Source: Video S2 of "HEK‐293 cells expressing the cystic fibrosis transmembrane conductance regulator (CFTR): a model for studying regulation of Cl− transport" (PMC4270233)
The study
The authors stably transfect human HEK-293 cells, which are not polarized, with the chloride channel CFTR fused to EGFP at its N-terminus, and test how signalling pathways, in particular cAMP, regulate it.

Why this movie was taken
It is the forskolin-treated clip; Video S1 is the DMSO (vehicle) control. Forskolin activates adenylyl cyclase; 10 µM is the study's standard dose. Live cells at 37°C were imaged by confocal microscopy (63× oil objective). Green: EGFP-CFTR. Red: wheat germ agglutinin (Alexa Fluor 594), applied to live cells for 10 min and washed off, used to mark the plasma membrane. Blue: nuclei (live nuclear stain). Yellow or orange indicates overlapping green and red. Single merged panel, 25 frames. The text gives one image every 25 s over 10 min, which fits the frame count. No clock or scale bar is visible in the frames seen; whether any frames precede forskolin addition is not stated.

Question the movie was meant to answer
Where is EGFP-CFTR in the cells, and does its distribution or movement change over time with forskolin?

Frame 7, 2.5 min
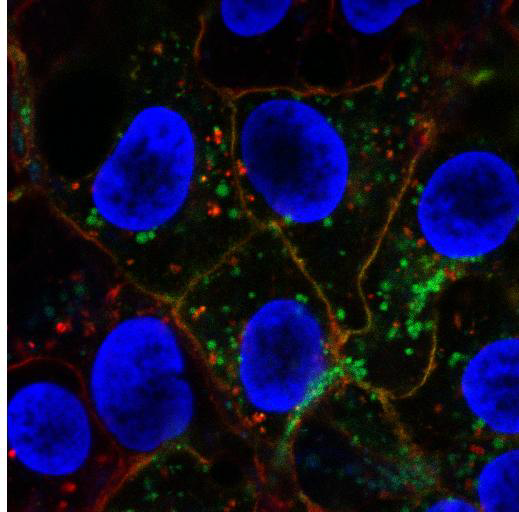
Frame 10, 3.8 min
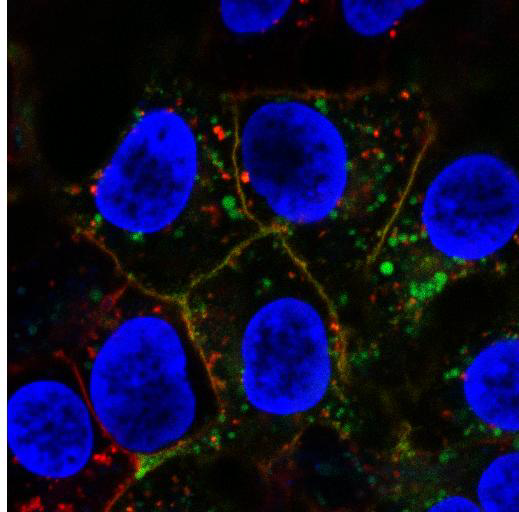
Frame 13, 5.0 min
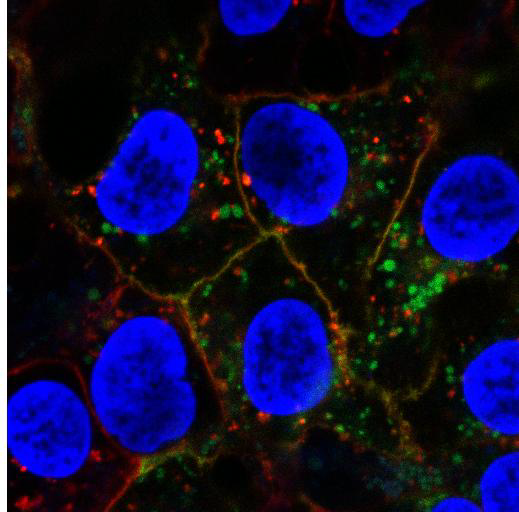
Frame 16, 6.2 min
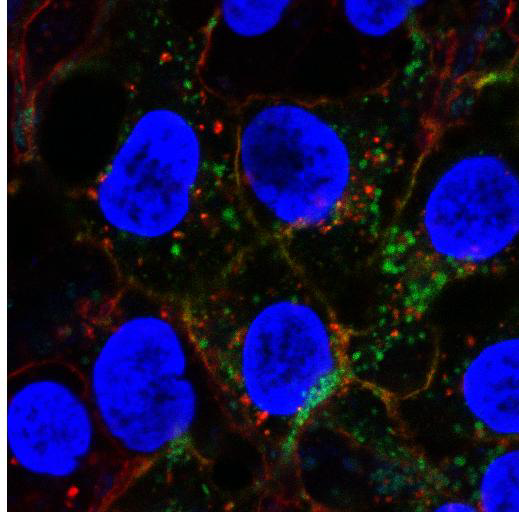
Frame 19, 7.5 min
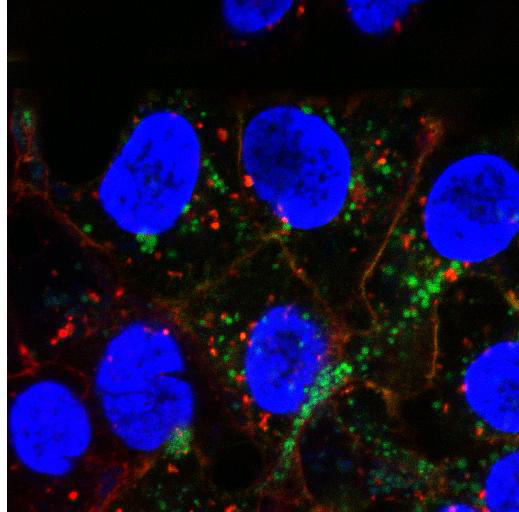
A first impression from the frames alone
The central junction advances steadily toward the lower cell, apparently starting only after the break at about 1.2 min. Seen: by eye in the matched close-ups, the junction holds its position from 0.0 to about 1.2-1.7 min. It then moves step by step toward the lower central nucleus and is still moving at 10.0 min. The gap between junction and nucleus narrows by roughly a quarter, while the lower three-cell junction and the lower nucleus move far less. The border joining the two junctions therefore shortens and rotates. The trend continues through depth changes in both directions, so a one-way focus shift does not explain it easily. Inference: the lower cell is losing area, or the upper cells are spreading or pulling. Established: opening CFTR can let chloride leave a cell, with potassium and water following, and cAMP can relax actomyosin, so either could alter cell shape. The onset would fit an addition near 1.2 min, but that time is a guess, and one field cannot separate forskolin from thermal drift or ordinary crawling.

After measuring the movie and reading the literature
Cell junction drifts before the drug is added
In one field, a meeting point between three kidney-derived cells slides about 2.7 micrometres in ten minutes, but its left-hand border was already moving before forskolin was added and the neighbouring cells shift the same way, so ordinary slow movement of the cell sheet is the likeliest explanation.

What could not be tested comes first: the DMSO movie has no matched junction, there are no volume data, and only three frames precede the drug. Everything below concerns one junction in one field.

Three HEK-293 cells meet near the centre, and their meeting point slides toward the lower cell's nucleus. It moves about 20-22 pixels in ten minutes, roughly 2.7 micrometres by the scale bar in Fig. 4B. The top of the lower nucleus moves about 3 pixels, so the gap closes by about a quarter. The lower-left junction moves less, so the border between them tilts and shortens. The first reader saw this correctly.

The timing claim does not hold. Methods says three baseline images preceded forskolin. During them the left-hand border was already moving toward the lower cell at 6 of 6 positions, by 1.0-2.5 pixels, and a single straight line fits better than a flat start at 5 of 6. The same tracker gives essentially zero on artificially frozen baselines. This meets the first reader's own refuting condition.

Some measurements go the other way. One left-border position favours a flat start. The right-hand border is unsteady: little net advance until frame 12, then 0.47-0.72 pixels per frame. Several features step at frame 4, where focal depth changes, and the template-tracked junction looks like a pause followed by a jump. So this is not one uniform drift, and a modest added drug effect cannot be excluded. The late advance of the right border does not match the paper's iodide efflux rate, which is highest at 2-4 minutes.

The movement is shared. The upper-right nucleus descends about 13 pixels, the upper-left about 9, and the top border 16-18. Upper cells appear to travel downward and crowd the lower one. Focus excursions do not deflect the well-tracked part of the left border by more than 2 pixels, and rigid drift is too small.

The DMSO field rearranges about three times less, but a similar difference existed before either addition, so it cannot be credited to forskolin.

At about 16 micrometres per hour the speed resembles spontaneous motion in confluent corneal epithelium, 12 micrometres per hour. Forskolin reduces volume in CFTR-expressing CHO cells, but nothing here measures volume. The paper shows the displacement in Fig. 4B without comment.

Verdict: real movement, onset after addition not supported, most likely ordinary sheet motion. The cause is inferred.

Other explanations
1) Forskolin-triggered shape or volume change: about 8%. For: addition falls between frames 3 and 4; border B gains speed later, after frame 12; forskolin shrinks CFTR-expressing CHO cells. Against: border A already moving, without clear acceleration; iodide efflux rate is highest at 2-4 min (Fig. 2), not when border B advances; lower nucleus outline does not shrink (8359 to 8525 px; weak, not the cell).
2) Mechanical or thermal relaxation from washing, mounting, light or addition: about 10%. Would also predate addition; cannot be separated from crawling.
3) Focus change moving slanted borders: about 5% as main cause. It probably makes the steps at frame 4, but reversible excursions move border A by at most 1.9 px at the column that tracked.
4) Rigid stage drift alone: under 2%. Lower nucleus about 4 px, junction about 20.

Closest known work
PMC7075903 (opened): confluent corneal epithelial sheets move spontaneously and coherently at 12 +/- 2 um/h. Same: multi-cell movement at similar speed without a drug. Differs: cell type, many cells, longer recording.
PMC7259668 (opened): 10 uM forskolin reduces CFTR-CHO cell volume (790 to 665 um3) by thickness (1.919 to 1.704 um). Same: drug, dose, CFTR over-expression. Differs: drug-dependent thickness change, no junction displacement.
PMC4270233 (source, opened): same movie, motion not discussed. Left as new: nothing of substance, only that one HEK-293 junction does this.

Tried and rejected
Junction template tracking slipped after frame 17 (score 0.37) and under-read the movement. A first segmentation merged nuclei and a watershed version failed in S2; replaced by outline fitting. The tracker on the right-hand short border wandered and was ignored. Ridge tracking at single columns mislocked at places, so band averages were used. S1 green landmarks moved under about 3 px but are out of focus. By-product, inference only: drift of about 0.0045 um/s is comparable with the DMSO vesicle speeds (0.005-0.008 um/s) and the passages read mention no drift correction; not tested.

